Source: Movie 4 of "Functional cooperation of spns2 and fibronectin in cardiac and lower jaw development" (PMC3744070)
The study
The authors use zebrafish mutants and morpholino knockdowns to test what the lipid mediator S1P, its transporter Spns2, its receptors and the adhesion molecule fibronectin do in heart and lower jaw development. They made s1pr1 and s1pr2 knockout fish with TALENs.

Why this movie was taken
Other groups had reported heart and vessel defects, including impaired blood circulation, after morpholino knockdown of s1pr1. This movie looks at a live s1pr1 knockout embryo, listed as 28 hours post-fertilization. It is a single-panel colour view that appears to be transmitted light; no fluorescent marker is visible. There are 29 frames; frame interval and scale are not given, and no clock or label is printed.

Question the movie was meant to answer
Is there blood movement in this embryo, and if so, where and what does it look like?

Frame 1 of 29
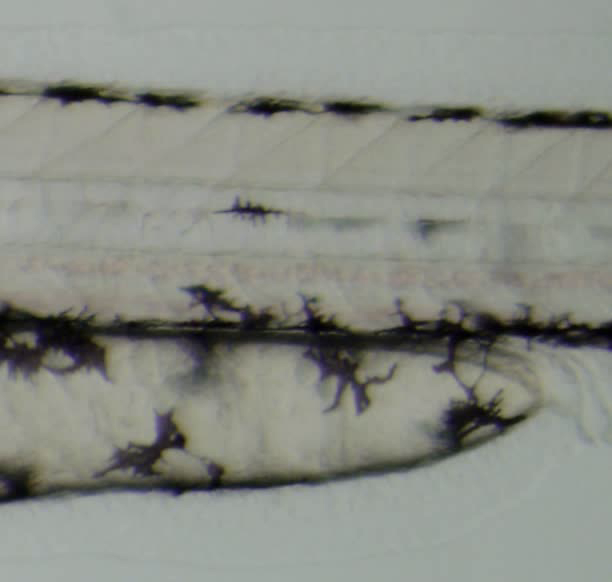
This is the trunk of a live zebrafish embryo, seen from the side, with the head presumably to the left, since the yolk extension tapers to its end near the vent on the other side. Beneath the oblique myotome boundaries lies the pale notochord, and just under it runs the axial circulation. Normally the heart drives erythrocytes tailward through the dorsal aorta, and the posterior cardinal vein below returns them.

Erythrocytes already fill at least one of these vessels. Their haemoglobin gives a mottled, pinkish band directly beneath the notochord, where the aorta should lie, and a fainter tint below it fits the vein. Blood has therefore formed and reached the trunk, but one still frame cannot separate flowing cells from stalled ones.

Branched melanophores line the back, the lateral midline and the yolk extension, hiding part of the vein's lower edge. This pigmentation looks advanced for the listed 28 hours, so the embryo may be older.

S1P, exported through Spns2, signals to S1pr1, which in other work helps stabilise endothelial junctions and vessels. If loss of S1pr1 stopped circulation, as the morpholino studies suggested, these cells should stay put; otherwise they should stream in opposite directions in aorta and vein. The probable mutant genotype is not fully certain.

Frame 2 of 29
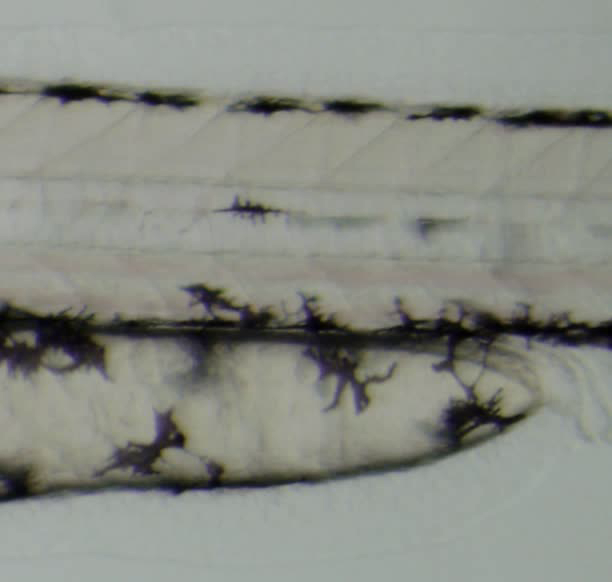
Erythrocytes in the dorsal aorta are probably moving, and their speed seems to have changed between these two frames. In the first, the band beneath the notochord was grainy, as if single cells or small clumps were nearly at rest. Now the same band is a smooth, continuous pink streak, while melanophore branches and myotome boundaries nearby stay sharp and in place. The embryo has therefore not shifted or gone out of focus; the change is confined to the blood.

The likely cause is the heartbeat. Ventricular ejection would push a pulse of cells down the aorta fast enough to blur them within one exposure, and between beats they would slow and become distinct again. Video compression can also smooth such faint texture, so the graininess needs to return in later frames to confirm a pulse.

A blurred streak gives no direction, so tailward flow is still assumed. The vein below keeps its faint tint, without resolvable cells to show whether blood is returning.

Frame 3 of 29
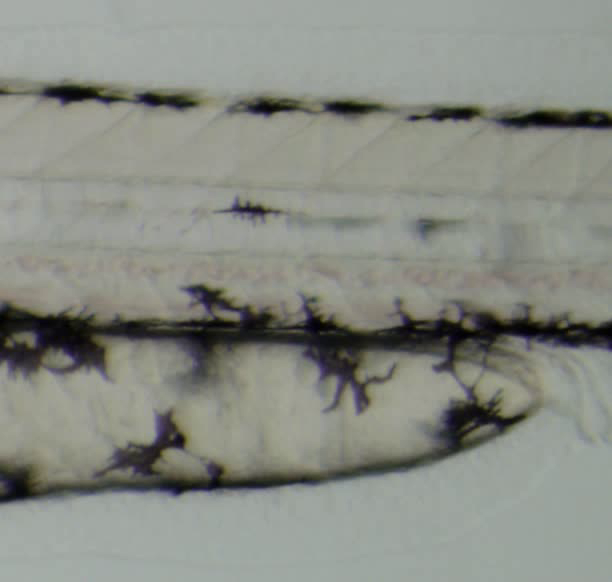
Erythrocytes in the dorsal aorta have probably slowed again. The smooth streak beneath the notochord has broken back into grains, the size of single cells or small clumps, along most of the visible vessel, while the melanophores and myotome boundaries have not moved. This is the return of graininess that the pulse explanation needed, and it makes a beating heart more likely: cells surge during ventricular ejection, then lose speed as the ventricle refills and aortic pressure falls. Because the change runs along the whole segment together, a pressure pulse fits better than a few loose cells drifting by.

One fast-slow alternation does not prove net flow. Cells rocking back and forth in a blocked vessel could also blur and sharpen, and compression could still contribute. Individual grains cannot be matched between these frames, so direction remains open. The vein shows no resolvable cells, but its tint shifts from place to place between the melanophores, several times more than nearby muscle or yolk changes. Its erythrocytes are therefore probably being redistributed too, in an unknown direction.

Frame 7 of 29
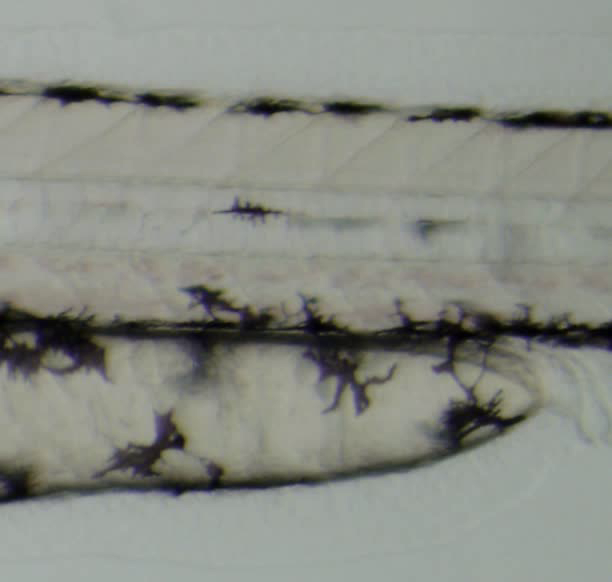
Erythrocytes in the dorsal aorta keep moving in what look like repeated pulses. The column beneath the notochord blurs into a streak, regains its grain, blurs again and is now grainy once more, while the neighbouring melanophores and myotome boundaries stay fixed. Repetition supports a beating heart over a single disturbance. However, the strict every-other-frame alternation could partly reflect video compression, or a heartbeat sampled too sparsely, so no heart rate can be read from it.

The better evidence is how the cells are distributed. The fairly even row of grains seen earlier has given way to patchier clumps separated by paler stretches, so the erythrocytes have been rearranged or replaced. This argues against a fixed, stalled column, and probably reflects uneven packing of cells passing through. Rocking in place is less likely but not excluded, since no clump can be followed here and direction stays unknown.

The vein is changing as well. Its tint deepens between the melanophores, first toward the end of the yolk extension and then farther headward, and partly fades again. Neighbouring tissue barely changes, so erythrocytes are probably shifting within the vein, although this does not show which way.

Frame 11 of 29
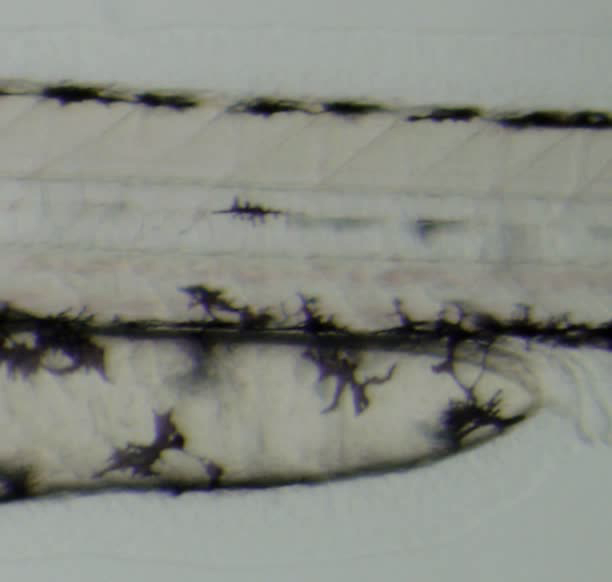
Erythrocytes in the dorsal aorta are moving tailward, as arterial flow from the heart should. The column smooths into a streak and breaks into patches twice more, and between two successive frames late in the interval, a slow and a fast one, its uneven pattern reappears about a third of a myotome farther toward the tail. The match holds in both the headward and tailward halves of the segment, while melanophores and myotome boundaries stay fixed, so the blood itself has travelled. The other steps are too large or too blurred to follow, and the alternation still cannot be read as a heart rate.

The posterior cardinal vein offers a hint of movement. In the gap between melanophores above the yolk extension, its tint fluctuates and is paler by the end of the interval, while nearby yolk and muscle stay constant. Fewer erythrocytes probably occupy that stretch, perhaps because venous return carries unevenly packed cells, but no headward shift can be followed. If this is the s1pr1 mutant, blood movement does not appear to be abolished here.

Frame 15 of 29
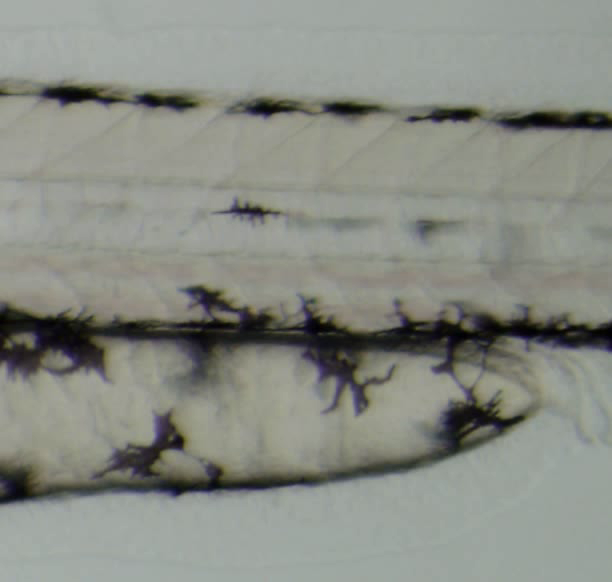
Erythrocytes in the dorsal aorta are now slow enough to follow through parts of the heartbeat, and they travel tailward. Over the first step the clumps keep their spacing and reappear about a quarter of a myotome nearer the tail; two frames later a new pattern advances by rather more than a third. Between these steps the pattern is lost, as expected if a faster surge carries in different cells. Fixed melanophores and myotome boundaries rule out movement of the whole embryo, so the blood is flowing along the vessel.

The column stays patchy for several successive frames and then smooths into a streak, so the strict every-other-frame alternation does not persist here. That makes a simple compression rhythm a weaker explanation. A beating heart sampled at too few points per cycle would give this drifting mixture of slow, resolved cells and fast, blurred ones.

In the posterior cardinal vein, the stretch toward the head stays pale, but tint returns between the melanophores nearer the end of the yolk extension. Erythrocytes are therefore probably redistributed within the vein, in a direction that cannot be followed.

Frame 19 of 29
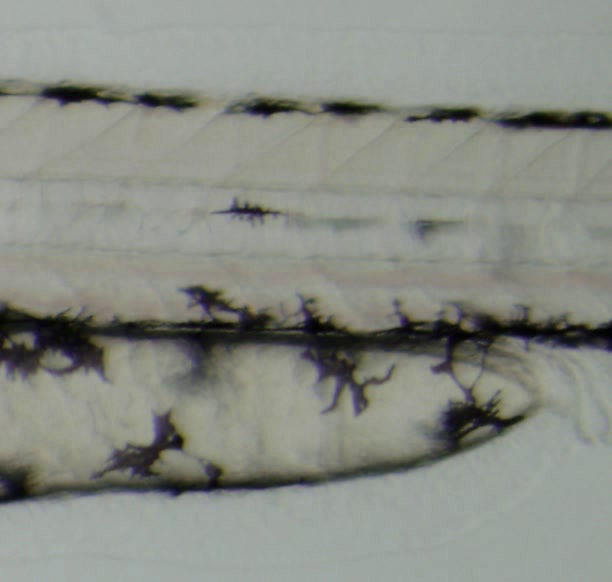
Erythrocytes in the dorsal aorta are still cycling between fast and slow movement, probably with each heartbeat. The column beneath the notochord starts as a smooth streak, breaks into grains and blurs again twice, while the melanophores and myotome boundaries stay fixed. Over the first step, as the streak breaks into grains, the uneven pattern advances tailward by rather more than half a myotome, farther than in the slow steps before, as if caught while decelerating. The grains are spaced differently in the two slow phases, so fresh cells probably arrive each time.

The every-other-frame alternation has resumed with its phase reversed: odd-numbered frames that were grainy early on are now smooth. A single slip fits a heart beating at nearly, but not exactly, half the frame rate, or an alias of another rate. It fits a fixed compression rhythm less well.

The tint of the posterior cardinal vein is faint but not steady, changing from frame to frame well beyond the surrounding tissue. Its erythrocytes are probably moving too, but no headward shift can be followed, so return flow is not demonstrated.

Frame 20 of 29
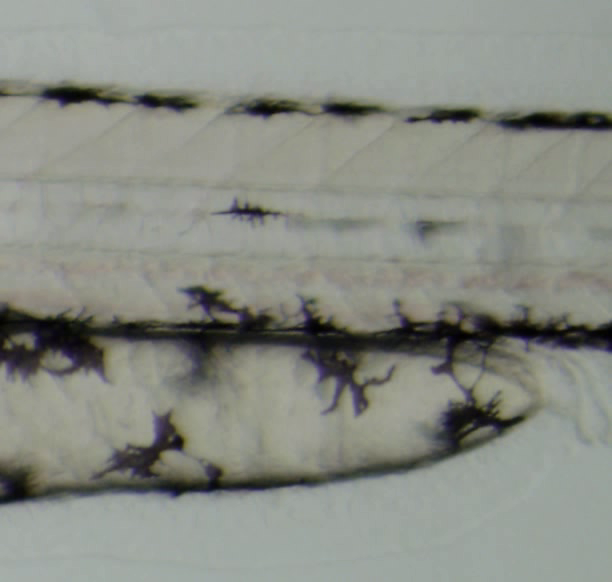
Erythrocytes in the dorsal aorta have slowed again, probably as the ventricle refills. The smooth streak beneath the notochord breaks back into grains along the whole visible vessel, while the melanophores and myotome boundaries stay fixed. This continues the alternation in its reversed phase and adds one more slow phase, but the interval is too short to give a heart rate or direction.

Toward the tail, the slowed cells sit in clumps separated by paler gaps. One gap, above the end of the yolk extension, lies at nearly the same place as a pale stretch in the preceding streak. It could be a cell-poor stretch that hardly moved, a fresh gap arriving there by chance, or tissue or compression masking the blood. Patchiness at that spot alone is therefore weak evidence that cells were replaced; the repeated change along the rest of the aorta is stronger.

The posterior cardinal vein keeps its faint tint, so return flow is still not shown.

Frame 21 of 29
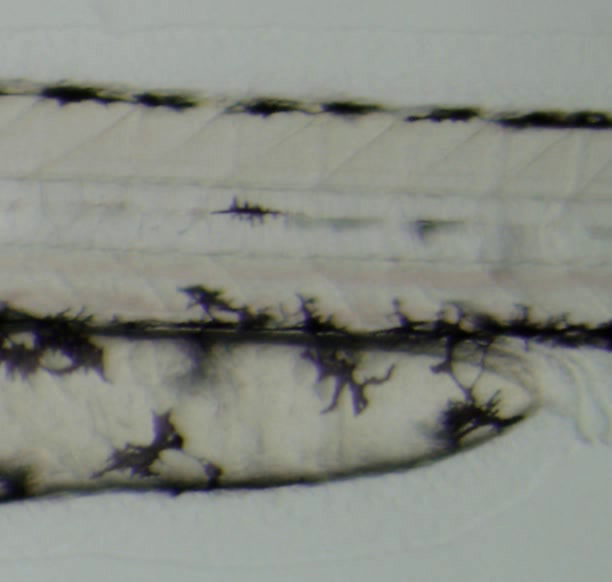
Erythrocytes in the dorsal aorta have probably sped up again, as the next ventricular ejection would make them do. The grains and clumps beneath the notochord merge into a smooth, continuous streak along the whole visible vessel, while melanophore branches and myotome boundaries stay sharp and in place. The simultaneous change again fits a pressure pulse, and the alternation keeps its reversed phase. As only one step is added, it gives neither a heart rate nor a direction, and compression may contribute to the smoothing.

Above the end of the yolk extension, the streak still looks uneven. A dusky patch there crosses both notochord and aorta and stays fixed, so overlying tissue or a blemish probably masks some of the blood, making the gap I noted earlier poor evidence about cell packing.

The posterior cardinal vein's tint deepens toward the head, several times more than nearby muscle or yolk changes in the same step. More erythrocytes probably occupy that stretch now, so venous blood is likely shifting, but whether headward is not shown.

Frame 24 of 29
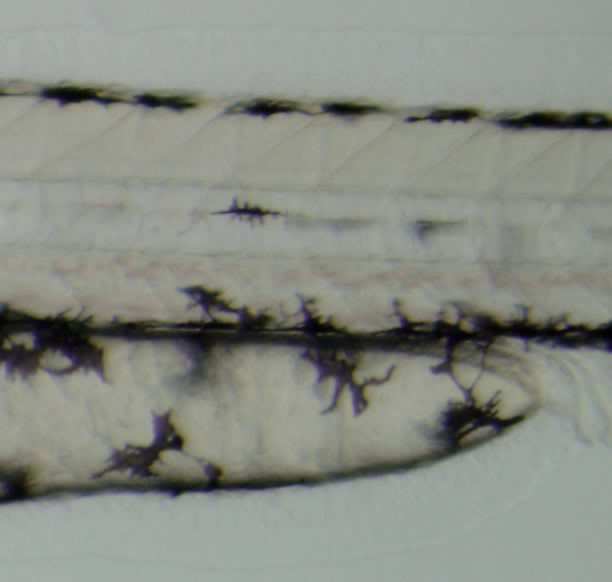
Erythrocytes in the dorsal aorta go through two more slow phases with a fast one between them, probably as the ventricle ejects, refills and ejects again. The streak beneath the notochord breaks into fine grains, blurs, then breaks up again into coarser, elongated clumps with paler gaps, while the melanophores and myotome boundaries stay fixed. The differing texture of the two slow phases suggests that each pulse brings in or reshuffles cells. The elongated clumps could be cells packed together or smeared slightly by residual motion. No clump can be followed across these steps, so they add nothing to the tailward course already seen.

The erythrocytes also stay within the vessel's course, with no visible pooling in the surrounding tissue. In other work, knockdown of s1pr1 weakened the endothelial barrier [PMC5996577], but this segment shows no obvious bleeding; subtler leakage or excess sprouting would not be visible here.

The posterior cardinal vein pales toward the head and keeps changing in texture more than nearby tissue does. Its erythrocytes are probably moving, but return flow toward the heart remains undemonstrated.

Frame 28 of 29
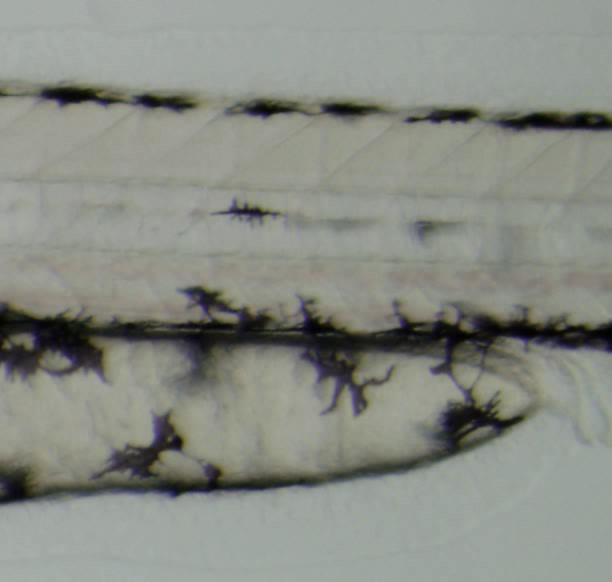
Erythrocytes in the dorsal aorta go through two more fast phases, each followed by a slower one, so the probable heartbeat-driven pulses persist almost to the end of the movie. The column beneath the notochord smooths into a streak, breaks into grains, smooths and breaks up again, while the melanophores and myotome boundaries stay fixed. The second streak is less uniform than the first, and its uneven pattern matches the preceding grains moved tailward by about a third of a myotome, so blood is still advancing along the aorta. In the last slow phase the cells form a finer, fainter speckle than the coarse clumps four frames earlier, either because different cells now occupy the vessel or because they were caught while still moving.

The posterior cardinal vein's tint is patchy and keeps changing more than the tissue around it, but no headward shift can be followed. Every clear displacement in the aorta so far has been tailward, which argues strongly against stagnant or merely rocking blood. If this is the s1pr1 mutant, losing the receptor has not abolished arterial flow here, although normal flow rate or a complete circuit cannot be judged.

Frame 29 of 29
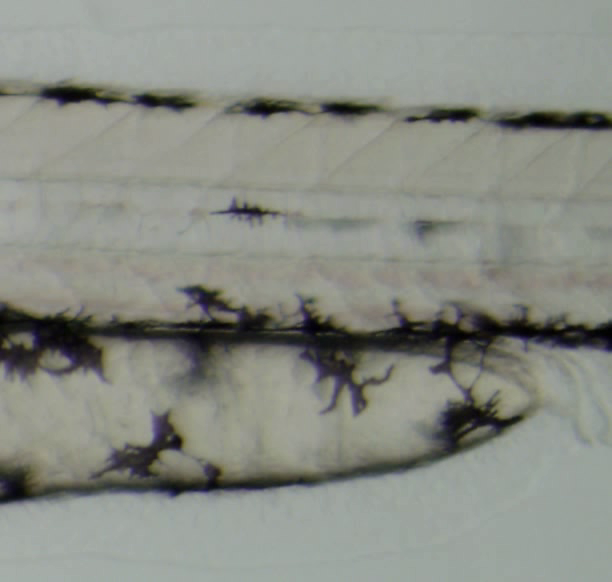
Erythrocytes in the dorsal aorta move tailward by about a third of a myotome in this last step. The speckled pattern beneath the notochord keeps its spacing and reappears nearer the tail, equally in both halves of the visible vessel, while the melanophores stay fixed. The column does not smooth into a streak this time: it is as grainy as in the frame before. The cells are therefore probably still in a slow phase, and the alternation has slipped again, as it would if the heart beats at nearly, but not exactly, half the frame rate.

The paler gaps between the clumps partly follow slanting bands, running down and tailward, as the ventral arms of myotome boundaries should. Overlying muscle boundaries, rather than uneven cell packing, therefore probably explain some of the gaps I described earlier; clumps that travel past these fixed bands are the better evidence of flow.

The posterior cardinal vein is tinted more strongly between the melanophores near the end of the yolk extension but paler toward the head, a change larger than in nearby tissue. The movie ends with blood flowing tailward through the aorta, while true flow speed and the direction of venous return remain unresolved.

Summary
In the zebrafish trunk, the heart normally drives erythrocytes tailward through the dorsal aorta, and the posterior cardinal vein returns them. Here the erythrocytes' haemoglobin reveals a blood column beneath the notochord. It forms grains in frame 1, a smooth streak in frame 2 and grains again in frame 3. Grainy phases probably mark cells slowed between heartbeats; streaks probably mark cells moving fast enough to blur after ventricular ejection. The alternation continues to frame 11; the column then stays patchy through frame 14, becomes a streak in frame 15, and alternates in reversed phase until frame 27. Frames 28 and 29 are both grainy, so the phase slips again. Where the pattern can be followed (frames 9–10, 11–12, 13–14, 15–16, 26–27 and 28–29), it moves tailward by about a quarter to just over half a myotome per frame. Melanophores and myotome boundaries hold their places and sharpness throughout. The vein's faint tint also changes from frame to frame, three to four times more than nearby muscle or yolk, but without a traceable direction. S1pr1 helps stabilise vessels in other work, but this movie does not show its action directly.

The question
Yes for the aorta. Blood moves in repeated pulses along the whole visible segment, and its net direction is tailward: every clear displacement runs that way, which makes a stagnant or merely rocking column very unlikely. Some gaps are fixed muscle boundaries, and compression may add smoothing, but clumps travel past those boundaries. Flow speed in real units is unknown, because neither frame interval nor scale is given, and the fastest phases cannot be followed. In the vein, erythrocytes are probably moving, yet return toward the heart is not shown. If this is the s1pr1 mutant, losing the receptor has not abolished arterial flow here; normal circulation remains unproven. A later paper describes s1pr1 findings in zebrafish as contradictory: knockdowns impaired flow, whereas it cites TALEN mutants of s1pr1 as free of developmental defects [PMC5996577].

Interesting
First, the aortic pulse slips phase around frames 11–15 and again at 28–29, fitting a heart that runs near, but not exactly at, half the frame rate, or an alias of another rate. The companion movie of what is presumably the wild-type embryo alternates at nearly the same apparent rate. The two hearts may beat alike, or shared recording may shape both. Fixed tissue shows hardly any matching change in sharpness, which favours the blood, so confidence is moderate. High-speed imaging of heart and aorta together, in mutants and siblings, would test this.

Second, the vein's tint varies without following the aorta's alternation. Passage through the caudal vessels may damp the pulse, leaving unevenly packed cells to drift past. Melanophores hide much of the vein, so confidence is low to moderate. Fast confocal imaging of gata1:dsRed erythrocytes in kdrl:GFP vessels, with particle tracking, would measure both flows.

Third, melanophores are large and branched along the dorsal, lateral and ventral trunk, which looks advanced for 28 hours. The companion embryo is pigmented at least as heavily, so both were probably imaged at a similar, later stage; precocious pigmentation in the mutant is less likely. This matters because circulation can start late and recover. Confidence is moderate. Staged, genotyped siblings imaged from 24 to 48 hours would reveal any delay in flow.

